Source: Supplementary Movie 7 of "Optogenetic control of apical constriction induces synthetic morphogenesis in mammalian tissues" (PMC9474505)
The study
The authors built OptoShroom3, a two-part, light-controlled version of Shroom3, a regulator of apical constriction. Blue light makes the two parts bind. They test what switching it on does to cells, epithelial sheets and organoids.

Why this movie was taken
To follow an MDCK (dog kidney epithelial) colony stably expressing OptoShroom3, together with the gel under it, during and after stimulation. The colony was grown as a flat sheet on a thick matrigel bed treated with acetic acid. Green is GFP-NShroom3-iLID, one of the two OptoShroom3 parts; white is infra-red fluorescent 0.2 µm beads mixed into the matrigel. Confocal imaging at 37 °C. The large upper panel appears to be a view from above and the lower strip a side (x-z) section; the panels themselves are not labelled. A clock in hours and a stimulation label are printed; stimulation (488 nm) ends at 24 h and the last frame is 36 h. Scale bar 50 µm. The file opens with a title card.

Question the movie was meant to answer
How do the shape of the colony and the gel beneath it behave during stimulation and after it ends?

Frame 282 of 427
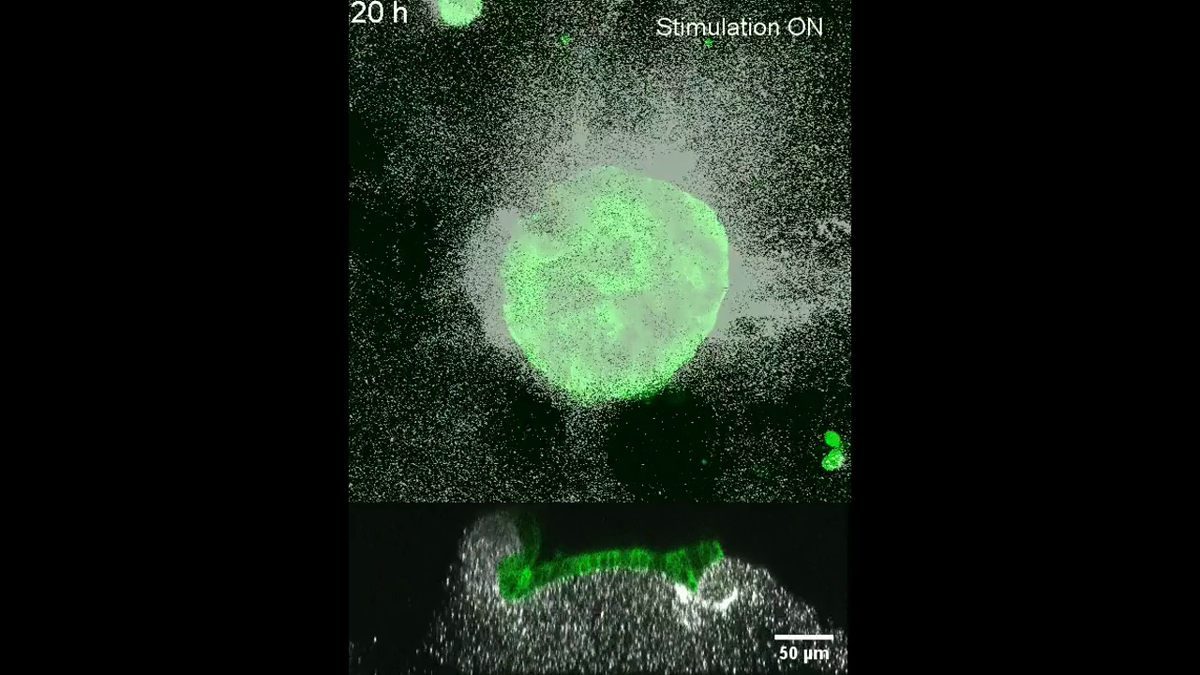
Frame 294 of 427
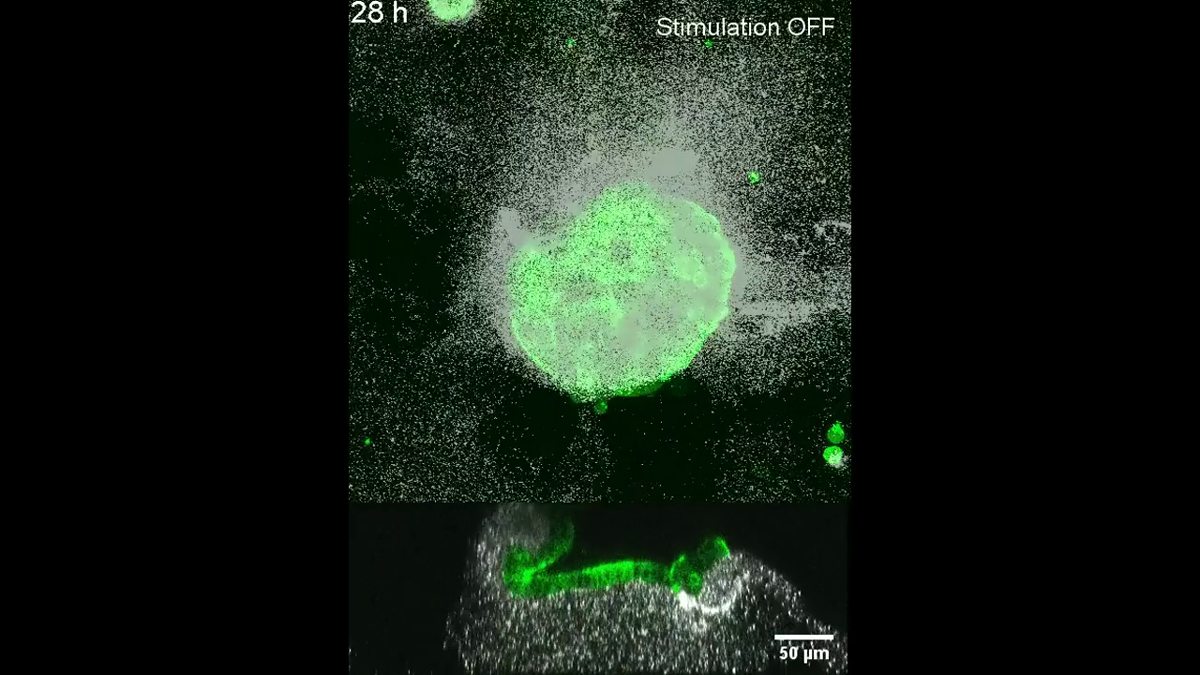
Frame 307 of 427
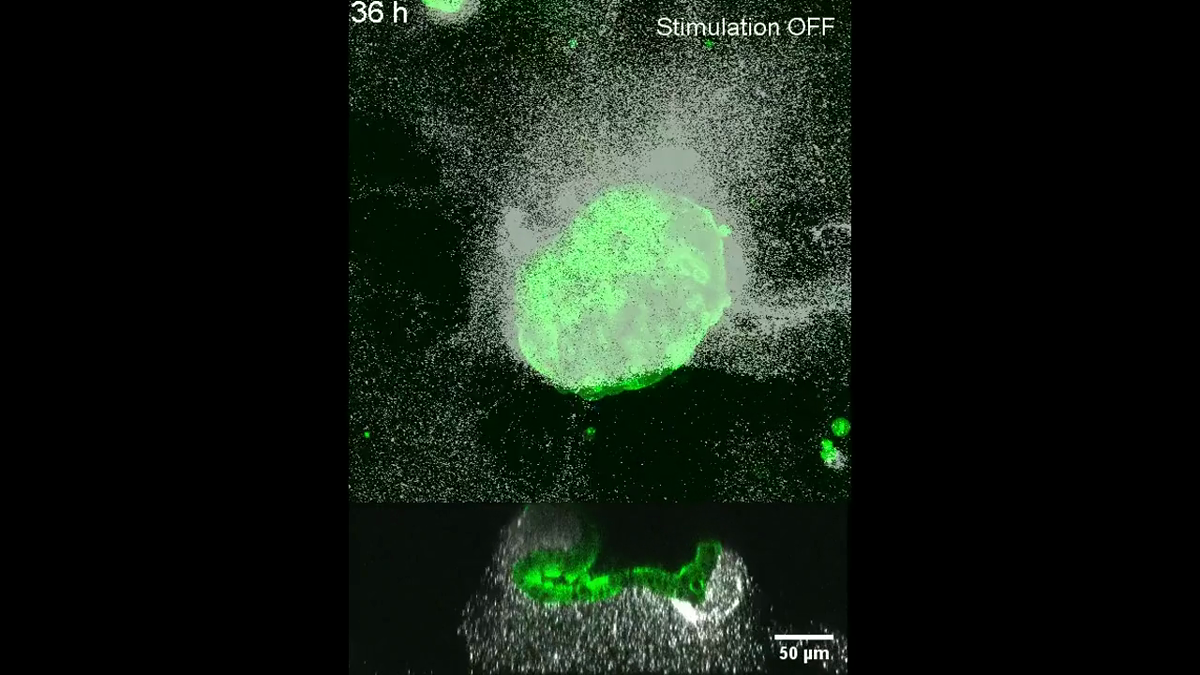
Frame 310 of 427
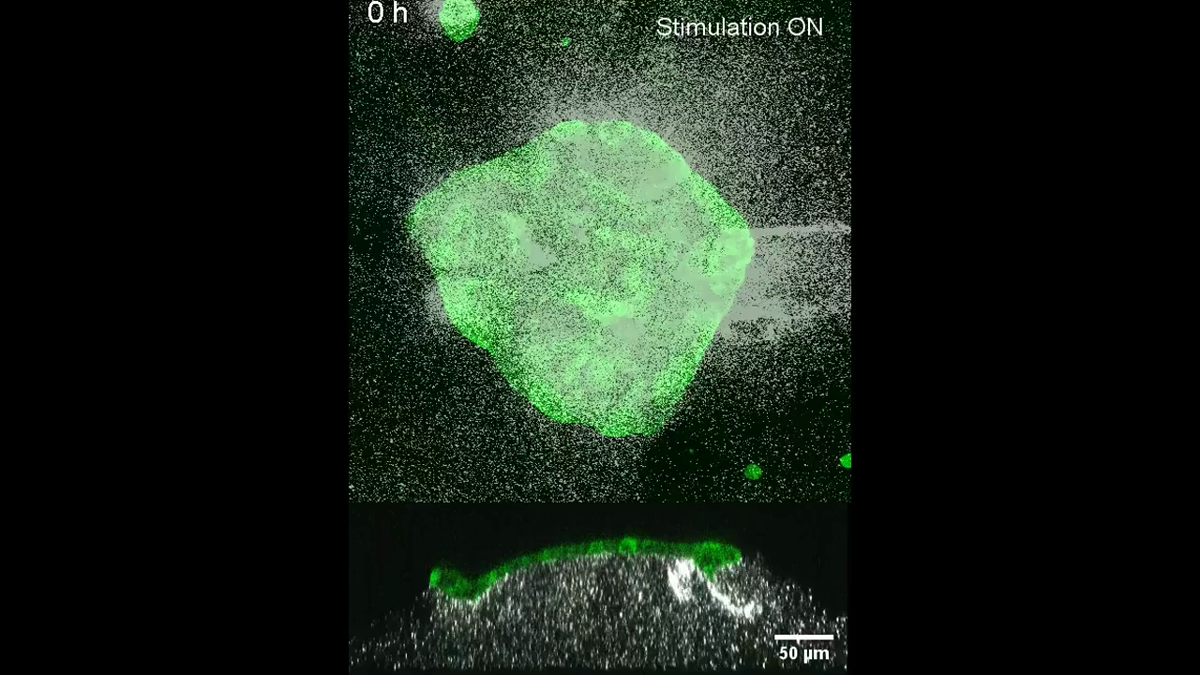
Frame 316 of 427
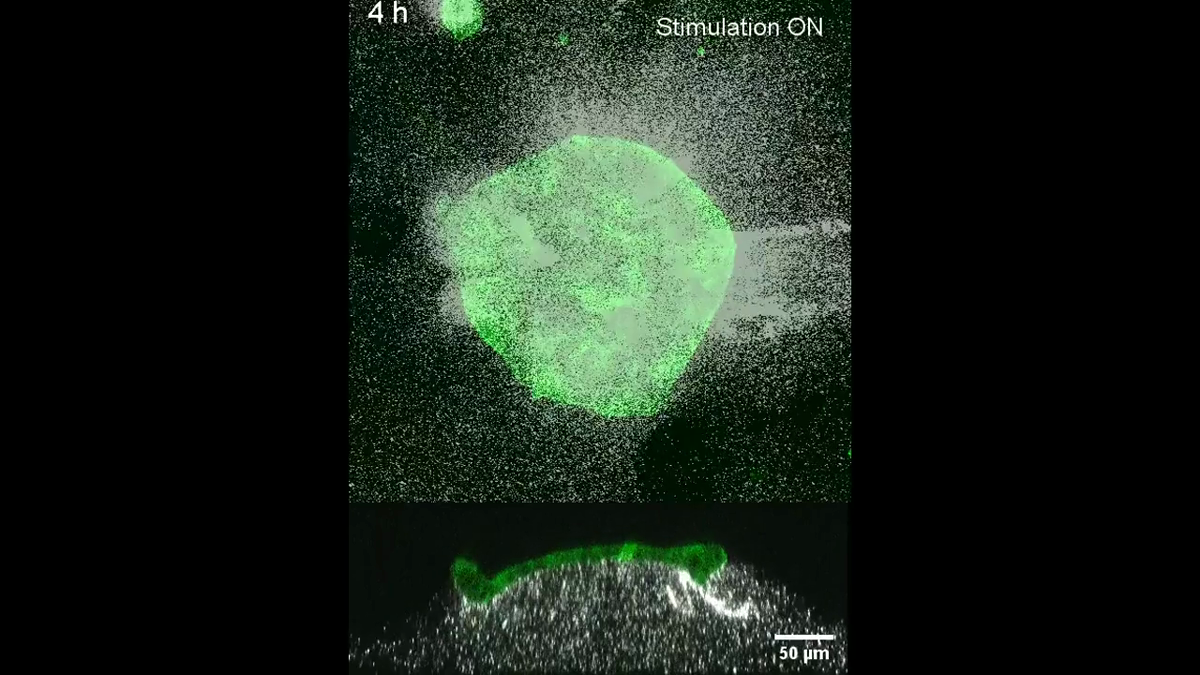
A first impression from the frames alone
The fold keeps closing after light ends although the outline almost stops contracting. Seen: the epithelium does not unfold in the 12 h after stimulation. The inner limb of the tall fold keeps arching over the central apical surface until about 32 h and the pocket nearly closes, while plan area shrinks much more slowly than in the last hours of light. Known: iLID relaxes within minutes or less, and a single stimulated apex in a flat monolayer reopens quickly in this study. Inference: in-plane contraction and out-of-plane bending have different requirements. The first may need light-driven tension. The second may be carried by endogenous actomyosin, stored gel deformation or a sheet bent past a tipping point. One colony cannot exclude simple jamming of the outline.

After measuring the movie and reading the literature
Tissue fold keeps closing after the light stops
In one filmed colony of kidney cells, the rolled-up edge went on closing and nearby gel kept moving inward for 12 hours after the light that triggers contraction was switched off, while the colony's outline shrank about four times more slowly than before.

What is missing comes first. Only one colony has light-off footage, and no movie tests the cause: there is no inhibitor, no cut, no imaging without blue light and no colony kept in light to 36 h.

In that colony, made to contract for 24 h on soft gel and filmed for 12 h more, both halves of the reader's observation are real. Projected area falls by 1.3% of the starting area per hour in 12-24 h and by 0.35% afterwards; the best break is 24 h, with 23 h nearly as good. The inner face of the fold advances about 5 pixels/h before and after light-off and slows after 30 h. By 36 h the deep pocket is largely filled. Nothing unfolds. The three loops in the file are one data set.

The interpretation holds only in part. Beads in the gel outside the colony keep moving inward: the ratio of dark to lit flow is 0.97-1.84 in 27 of 27 ways of measuring it. So the outline alone does not report the inward motion. Some measurements go the other way. Comparing only the 6 h on either side, a minority of variants fall. The southern sector pauses or slightly reverses for 4 h. The section width does not show the stall. And speed is not force: a torn gel may creep as fast under less tension.

The likeliest source of the motion, at about even odds, is the cells' baseline contractility. Unmodified MDCK colonies on Matrigel draw beads in and build 3D structures by ROCK- and myosin-dependent contraction at their edge. Light may have been needed only to tear the stiffened gel and turn up the margin. Passive completion, as in fly mesoderm, and weak reactivation by GFP imaging remain open. Control colonies imaged 3 min per hour do not fold as a group (Fig. 4; movie 6 control keeps 92% of its area), but at least one of seven looks upturned at its ends. Crowding could slow the outline, although a lit colony in movie 6 shrank from 59% to 46% in its last 4 h.

The paper already states that folding 'kept on progressing' after light and calls it irreversible, using this colony. Its five-colony mean area slows at first and then falls again, so the near-stall belongs to this colony. Supplementary Figs 9-11 contain no light-off data. What is left as new is the comparison of rates, fold and gel against outline, in one colony: a modest addition to a known effect.

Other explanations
1. Passive completion by a sheet bent past a tipping point, gel creep or stored stress: about 25%. For: precedent in fly mesoderm (PMC8896829); plastic tearing of Matrigel (PMC6834294); no unfolding. Against: 12 h of inflow with no overall decay, though slow creep could do this.
2. Residual activation by 488 nm GFP imaging: about 15%. For: GFP is still acquired after 24 h; the schedule is not stated. Against: unlit colonies imaged 3 min per hour keep mean curvature and area (Fig. 4d,f; movie 6 control 0.92). A dose too weak to start a fold could still sustain one.
3. Crowding as the cause of the area slowdown alone, compatible with the above: about 30%. For: thick sheet, filled pocket, 23 h break nearly as good. Against: the lit colony in movie 6 went from 0.59 to 0.46 in its last 4 h without stalling; it is one different colony.
4. Crawling or apical-apical zipping of the pocket: about 10%. Precedent PMC4149355. Untested.
5. Segmentation, section or display artefact: below 5% for continued closure, about 10% for the size of the area kink.

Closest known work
Nearest: PMC9474505 (source, opened): same colony; states continued, irreversible folding after light. Left as new: only the rate comparison, in one colony.
PMC4571640 (passages read): MDCK on Matrigel draw in gel and form 3D structures through ROCK/myosin II contraction at the sheet edge. Same cells and matrix; no light tool, gel-filled 'tulip hat' shape.
PMC8896829 (passages read): in fly mesoderm actomyosin is needed early but dispensable after a transitional stage. Same point-of-no-return logic; there contractility is inhibited, in an embryo, within minutes.
PMC4149355 (passages read): MDCK sheets fold from the periphery under a collagen overlay; peripheral migration depends on integrin-beta1 and Rac1. Different trigger.
PMC6834294 (passages read): contractile cells tear and plastically deform Matrigel; no epithelial fold.
PMC6006163 (abstract only): light-induced folding in fly embryos; persistence not addressed in the abstract.

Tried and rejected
Gel recoil at light-off: only the south sector pauses or slightly reverses for 4 h; one colony cannot separate loss of tension from local tearing. Steady bead speed as proof of steady force: rejected, because the gel is torn and creeping. The first bead pass partly overlapped the colony and was replaced. Fold height rejected because the fold leaves the imaged volume. x-z width rejected as a firm stall measure because it depends on threshold and tissue moves through the section. Crowding at about half the starting area as a general limit: weakened by the lit colony in movie 6. Movies 6 and 8 show no light-off period.

